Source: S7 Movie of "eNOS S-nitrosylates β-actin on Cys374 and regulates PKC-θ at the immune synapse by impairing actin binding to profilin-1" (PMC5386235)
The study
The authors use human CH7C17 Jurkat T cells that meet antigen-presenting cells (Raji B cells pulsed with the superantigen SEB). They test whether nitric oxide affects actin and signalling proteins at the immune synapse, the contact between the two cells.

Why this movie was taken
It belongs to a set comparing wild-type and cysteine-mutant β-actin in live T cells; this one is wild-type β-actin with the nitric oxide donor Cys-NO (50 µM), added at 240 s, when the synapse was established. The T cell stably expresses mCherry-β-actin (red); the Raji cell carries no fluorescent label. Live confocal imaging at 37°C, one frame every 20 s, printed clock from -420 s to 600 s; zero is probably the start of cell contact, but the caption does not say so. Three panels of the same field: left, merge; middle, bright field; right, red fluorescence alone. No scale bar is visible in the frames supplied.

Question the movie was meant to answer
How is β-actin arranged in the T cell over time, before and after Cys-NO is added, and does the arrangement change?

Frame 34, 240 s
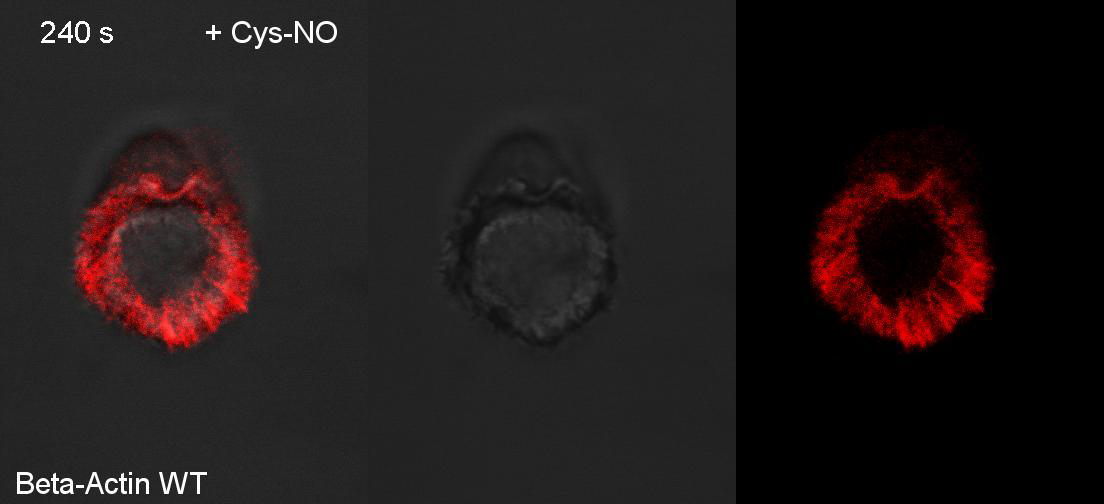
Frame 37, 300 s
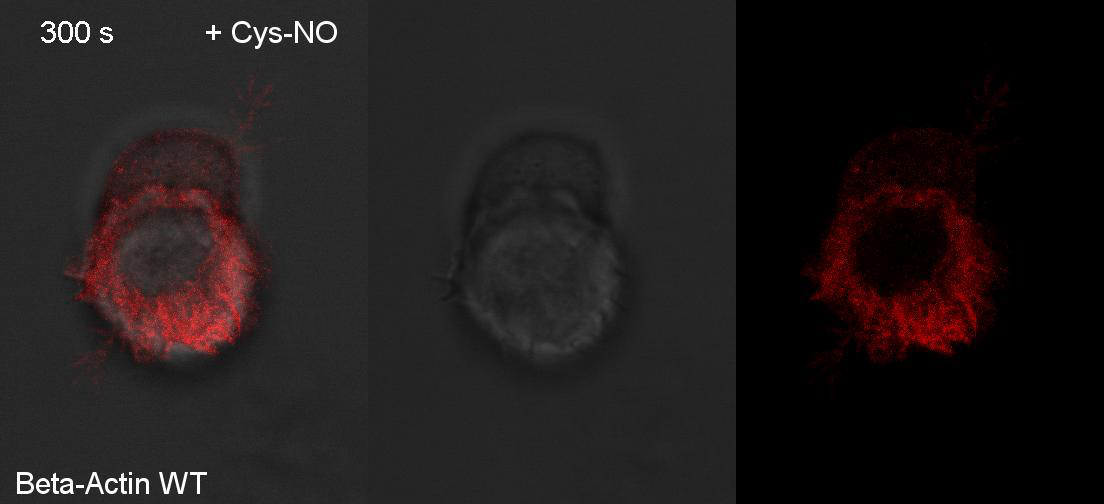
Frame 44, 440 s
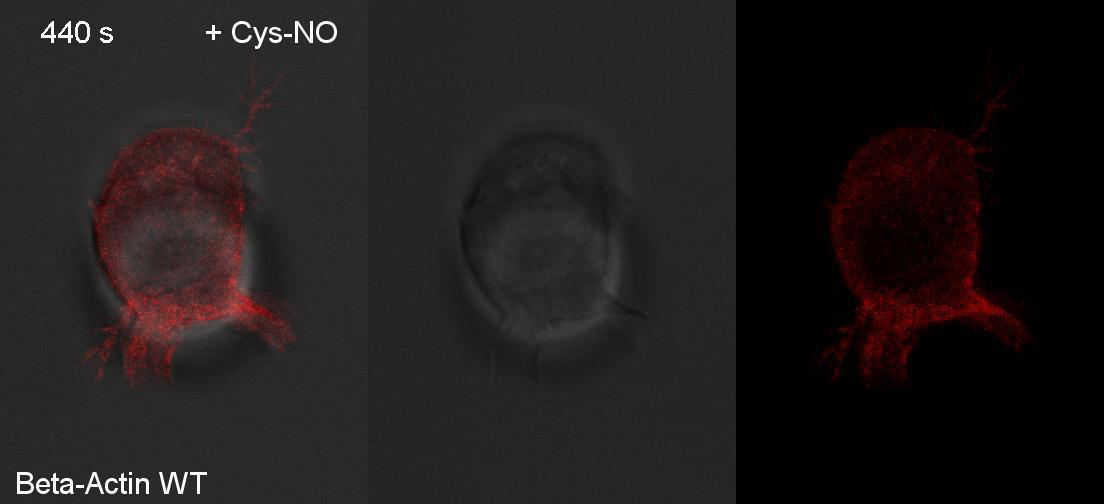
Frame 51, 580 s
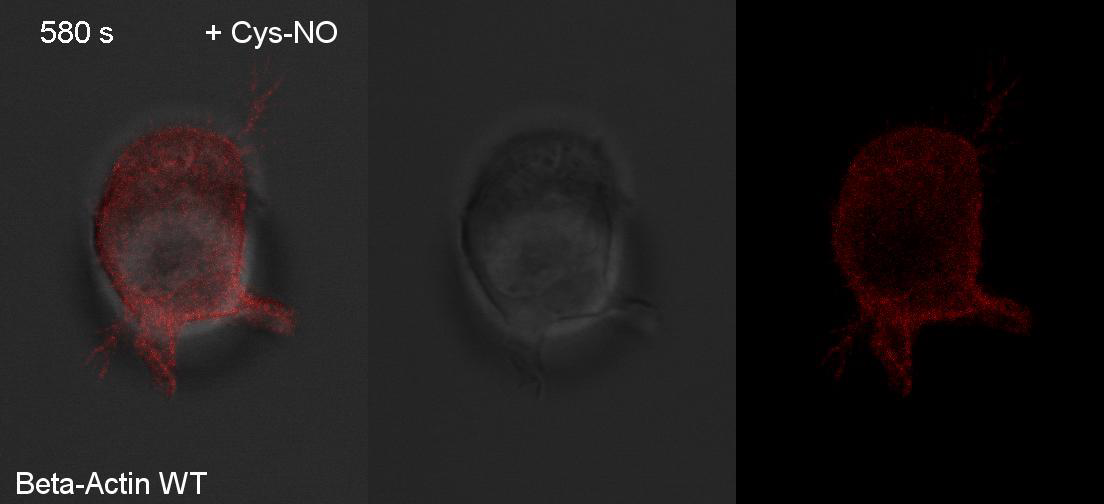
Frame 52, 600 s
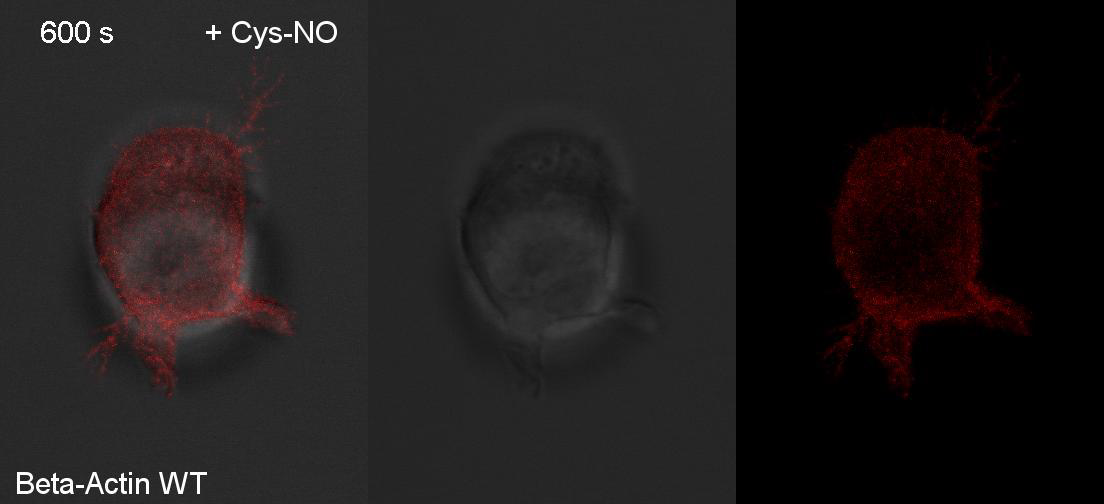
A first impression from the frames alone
Ring β-actin is lost while the body regains the signal it had lost when the ring formed. Seen: the body dims as the ring appears (0 to 100 s). After Cys-NO the ring becomes ragged by 300 s and is gone by about 400 s, while the body brightens and the two corners lengthen. Known: actin monomers and filaments exchange through a shared pool, and NO can modify cysteine thiols. Inference: the ring may hold a large share of a limited pool that it releases when rim assembly fails or filaments destabilise. Bleaching cannot brighten the body. A rival reading is that the T-cell body slides or rotates into the imaged plane as the contact turns.

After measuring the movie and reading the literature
Cell-body actin dims and rebrightens opposite synapse ring
In one T cell, actin fluorescence in the rear of the cell fell about four-fold in the imaged plane as an actin ring formed against its target cell, and regained a little over half of that level after the ring fell apart following addition of a nitric oxide donor; a shared actin supply could explain this, but so, in part, could the cell changing shape.

The decisive tests are missing: there is no Z-stack, no separate monomer and filament readout, no vehicle control and no second donor-treated movie. What follows is one cell in one plane, with three comparison cells.

The observation is real. As the ring forms in S7, rear-body actin falls from 51 to 16 within 80 s and 12 by 220 s; after Cys-NO the ring frays and the body climbs to 28 at 480 s and 30 at 600 s. All 12 body boxes agree. Before contact the body was not bleaching measurably (+1% per 100 s), bleaching cannot raise signal, and the tether does not rise with the body.

What it means is less certain. The rear outline barely moves and its vesicles look sharp throughout, which argues against the body simply sliding into view. Yet bright field turns from a ragged disc into a smooth oval (half-time 362 s), between ring loss (308-357 s) and body recovery (376-426 s). The order is stable; the lag, 20-115 s, is not. A focus or handling jump falls on the frame labelled +Cys-NO, and total signal in the plane falls in both phases, with twice as much lost as gained during recovery.

Sharp dimming with ring formation is clear in 2 of 3 ring-forming cells: S7 and S8. In S6 the body was already declining 27% per 100 s and goes to 33% over 0-150 s, although its share of total falls by half. The ring-less C374S cell loses signal slowly. Clear rebrightening is 1 of 3. S6 keeps its ring and stays dim; S8 partly rebrightens without donor as its ring weakens, with contamination possible. So NO is not shown to be needed, and untreated rims also retract (PMC3890291).

I favour exchange of actin between body and ring, slightly better than even for dimming and somewhat under even for recovery, with cell reshaping the chief rival. A limited pool and a causal role for NO are untested.

The paper reports ring disorganisation in this movie and, on coated glass, more lamellar and cytoplasmic actin after Cys-NO, with ratios and fractions plotted. Its fixed Cys-NO conjugate still shows contact actin and a dim body (Fig 8E), which does not fit a simple refill. S7 and S8 Figs have no Cys-NO images. Competition for actin is established elsewhere (PMC6586355; B-cell parallel PMC6401660). What remains new is a modest live time course.

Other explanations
1. The T-cell body or contact turns, rounds or shifts in z. About 35% as main cause of rebrightening, and likely a contributor (1 of 1 cell shows the shape change). FOR: bright field goes from ragged disc to smooth oval at 320-460 s, half-time 362 s, before every body half-time (376-426 s); focus jump at 240 s; total not conserved. AGAINST: fixed outline, rise across the whole cap, sharp vesicles. Not excluded.
2. Ring retraction with age rather than NO. About 35% as cause of ring loss here. FOR: in PMC3890291 GFP-actin rims last up to about 10 min then retract; S8 ring weakens without donor. AGAINST: S6 ring persists to 420 s (n=1), S7 loss begins at addition, the paper states a representative of at least five experiments per condition.
3. Bleaching. About 20% as a large part of the dimming across movies: strong in S6 (body already falling 27% per 100 s before contact), weak in S7 (body +1%, total -4% per 100 s before contact). Cannot cause rebrightening.
4. New assembly in the body cortex instead of released monomer. About 15%; the probe cannot separate them.
5. Detector or display gain change. About 3%; ring and body move oppositely and the tether does not follow.

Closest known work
Nearest: PMC5386235 (source, opened): same movie; ring disorganisation and, on coverslips, more cytoplasmic actin after Cys-NO. Left as new: only the live body-against-ring time course in a conjugate (n=1), and sharp body dimming as the ring forms (2 of 3 cells).
PMC3890291 (opened): GFP-actin Jurkat/Raji; rim forms and retracts without NO. Passages read do not measure the body.
PMC6586355 (opened): competition for limited monomers; introduction cites cell studies. Same principle; in vitro beads.
PMC6401660 (opened): B-cell synapse; synaptic F-actin and Arp2/3 recruitment associated with partial centrosomal depletion. Different cell and pool.
PMC6499072 (opened): central actin clearance and recovery at the T-cell synapse; not body against ring.
Not opened, search text only: PMC3295738, PMC2762960 (NO and actin S-nitrosylation), PMC2652108 (F/G actin in lamellipodia).

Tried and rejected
- First cap box (y 145-185) jumped from 18 to 33 at 240 s: ring edge entering it. A higher box shows no jump at 240 s.
- Tether as focus marker: fades with the body at 0-60 s (which fits a focus change as well as depletion), vanishes at 240 s, steady later; too noisy to calibrate z.
- Closed in-plane budget: rejected.
- Fixed lag of 80-90 s, and a 'slow intermediate' built on it: withdrawn; the lag is 20-115 s by box.
- 'Repeats in 2 of 2 other movies': narrowed; S6 does not clearly accelerate over 0-150 s (-33% against -27% per 100 s), though it does at 60-150 s (-54%).
- S8 fixed body box contaminated by the ring; replaced by tracked cap and rear band, still imperfect.
- S9 box clipped by frame edge early; used only for lack of an abrupt drop.

